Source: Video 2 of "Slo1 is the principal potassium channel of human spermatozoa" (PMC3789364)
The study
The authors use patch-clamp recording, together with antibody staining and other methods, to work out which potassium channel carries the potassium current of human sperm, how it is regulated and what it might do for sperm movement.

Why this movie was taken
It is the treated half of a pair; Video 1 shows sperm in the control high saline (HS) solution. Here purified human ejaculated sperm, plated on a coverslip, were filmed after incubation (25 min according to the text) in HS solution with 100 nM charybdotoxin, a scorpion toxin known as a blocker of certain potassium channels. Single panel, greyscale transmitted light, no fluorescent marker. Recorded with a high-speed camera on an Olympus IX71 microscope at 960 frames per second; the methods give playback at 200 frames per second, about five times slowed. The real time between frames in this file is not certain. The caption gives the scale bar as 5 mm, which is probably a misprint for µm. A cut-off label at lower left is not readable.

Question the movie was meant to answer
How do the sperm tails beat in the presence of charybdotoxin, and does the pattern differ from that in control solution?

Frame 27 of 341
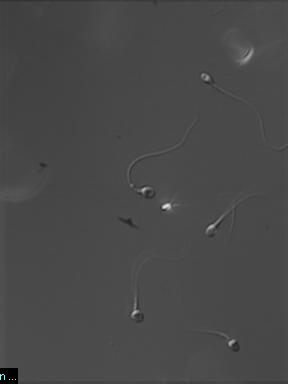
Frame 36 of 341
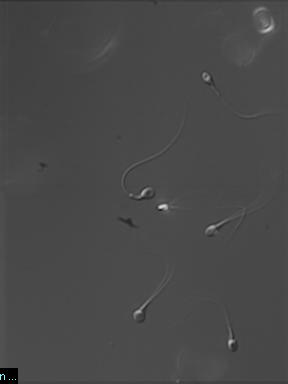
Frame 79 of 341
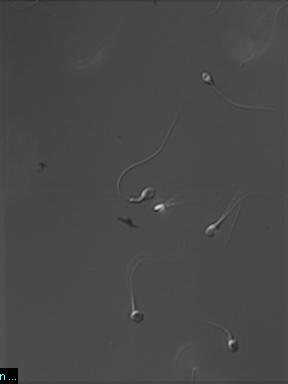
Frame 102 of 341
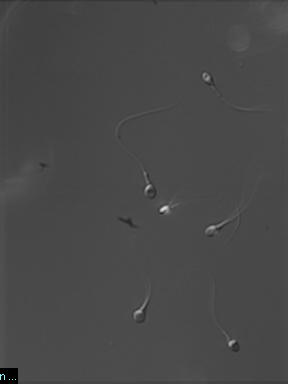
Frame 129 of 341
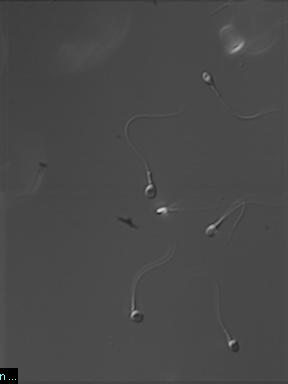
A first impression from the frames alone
One half-beat is prolonged twice, starting at the same phase of the cycle each time. Seen: around frames 1-20 the central flagellum passes through shapes like those of its ordinary cycles. The front bend on one side then fails to leave the neck and overgrows into a hook. It tightens to about frame 72, loosens slowly to about frame 91 and swings back within about 11 frames. Several regular cycles follow, then the same bend on the same side overgrows from about frame 285. In the frames available, the opposite half-beat never stalls. Inference: switching off one set of dyneins is occasionally delayed while the other switch works normally. The slow build and quick release resemble a relaxation-type oscillator. A general loss of energy would probably affect both half-beats. A phase-specific stall is more informative than a generally slower or more asymmetric beat, and the background does not explain it. A one-sided mechanical catch would look similar.

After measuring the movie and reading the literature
A sperm tail twice delays its return stroke
In one toxin-treated human sperm the front of the tail twice kept bending to the same side for about two to three beat-lengths instead of reversing, while four neighbours beat on without a pause; what appears to be the same cell did not do this in the control movie.

Limits first: this is one responding cell of five treated, with two events, of which one has an end. Calcium, voltage, washout and loosely tethered cells, the tests that would give a cause, cannot be run on these movies. A second look at the entry also went against part of my first reading.

A sperm tail normally bends to one side near its base, sends that bend to the tip, and bends the other way. In the central cell this alternation is delayed twice, both times with the bend on the left. The left-hand dwell becomes 88 frames, and at least 59 in the unfinished second event, against 12-17 in six ordinary cycles. The right-hand dwell stays at 13-15 frames in seven of seven passages. Frames are not repeated and none of four neighbours pauses, so the movie did not stop.

Both holds start from an ordinary right-hand extreme. Against a clean set of ordinary cycles, the leftward sweep lags by eight frames later in both events, before reversal is due; the neck angle then leaves the ordinary range at 12 and 16 frames. So the holds begin at a similar phase, but as a slowing, not as a missed switch alone. The bend keeps growing, to 245 and 232 degrees, where ordinary cycles stop near 130, and the rest of the tail almost stops. It then loosens slowly and returns at an ordinary speed, along a path outside the ordinary range until about the next extreme. The comparison with a relaxation oscillator is not supported.

The two movies very probably show the same cells: five heads share one shift while dirt stays put. In control the central cell makes 23 cycles of 14.5 frames and no hold; with toxin its ordinary cycles take 24-31 frames and lean to the side of the holds. The neighbours lengthen their beats by only about 6-19%. Which of this the toxin caused is untested.

Elastic resistance of the stuck head remains a fair rival: the head turns in place, and a slowed sweep would suit it. The bright sperm nearby is an unlikely obstacle, being farther away in the second hold.

The paper states an asymmetrical, hyperactivation-like pattern and plots no tail movement in the figures I opened. Reversible J-shaped arrest in human sperm is known, as is slowed, strongly bent beating of adhered cells under another drug. What remains is a frame-by-frame view of two such arrests in one cell: a known behaviour, well resolved.

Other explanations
1. Elastic or one-sided catch of the stuck head on glass (about 25%). For: the head centre moves less than 1 px while the head turns with the neck; the leftward sweep is slow before the hold, as resistance could cause. Against: the point 14 px along the tail moves smoothly from (142,179) to (144,204) and back, so it is not pinned. The needed test, loosely tethered cells, cannot be run here.
2. Obstruction by the bright neighbouring sperm (about 5%). For: it was not beside the head in this position in control, and is 14-22 px away in hold 1. Against: it is 25-31 px away in hold 2, farther than in regular cycles (mean 22.7 px).
3. Roll or out-of-plane bend (about 5%). Against: head stays in focus and tail traceable. Depth was not measured.
4. General energy loss: unlikely, as full regular beats lie between the holds.
5. Repeated frames: excluded, and neighbours beat through both holds.
6. Spontaneous arrest unrelated to toxin: not separable; J arrest occurs without drug.

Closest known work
PMC6736438 (opened, passages), the nearest: human sperm 'type 4' behaviour, tight midpiece bending into a J or coil with arrest or twitching, interspersed with 100-500 ms bursts of beating; under 3% of control time; equated by its authors with freeze/freeze-flex. Same: reversible J arrest between bouts of beating. Differs: free-swimming cells, 1 s visual bins, arrest up to 20 s. Left as new: frame-by-frame entry and exit in two events, with a matched control recording.
PMC4448887 (opened, passages and discussion): adhered human sperm before/after 4-aminopyridine; 13 of 34 beat with multiple frequencies, lowest mode -45%, proximal bending +130%; one cell with a reversible midpiece kink while waves continued. Same: preparation, slowing, bending. Differs: drug; no single-beat hold in what I read.
PMC10061002 (opened, passages): demembranated Ciona sperm with a calaxin inhibitor at high calcium form the principal bend and no reverse bend. Same: one-sided failure to reverse. Differs: species, model, lasting arrest.
PMC4354980 (opened, passages): tethered and rolling mouse sperm; no such hold in the passages.
PMC5680276 (abstract only): beat asymmetry in tethered human sperm.

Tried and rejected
Duplicate frames (none). Two early tracers failed; the self-avoiding tracer fails briefly near frames 78-93, 102 and 267. False peaks at 80 and 92 contaminated the first envelope; the clean envelope went against two of my draft claims, both withdrawn: an ordinary sweep until +10 to +12 frames, and resumption of the cycle where it was left. Neighbour intervals of 37-61 frames in the first kymograph looked like possible pauses; better tracking removed them. The neighbour tracker loses the central hook, so only the tracer is used there. Cell matching: five heads shift together by 17-20 px in x and 2-5 px in y with correlations of 0.68-0.93, while fixed dirt shifts 0; one small spot failed to match (0.49), and the bright sperm is not in the matching place. Contact with the bright sperm (not consistent). Hidden distal rhythm during holds (none regular). Fast release (ordinary). Literature searches for phase of entry into arrest gave none in titles and abstracts.

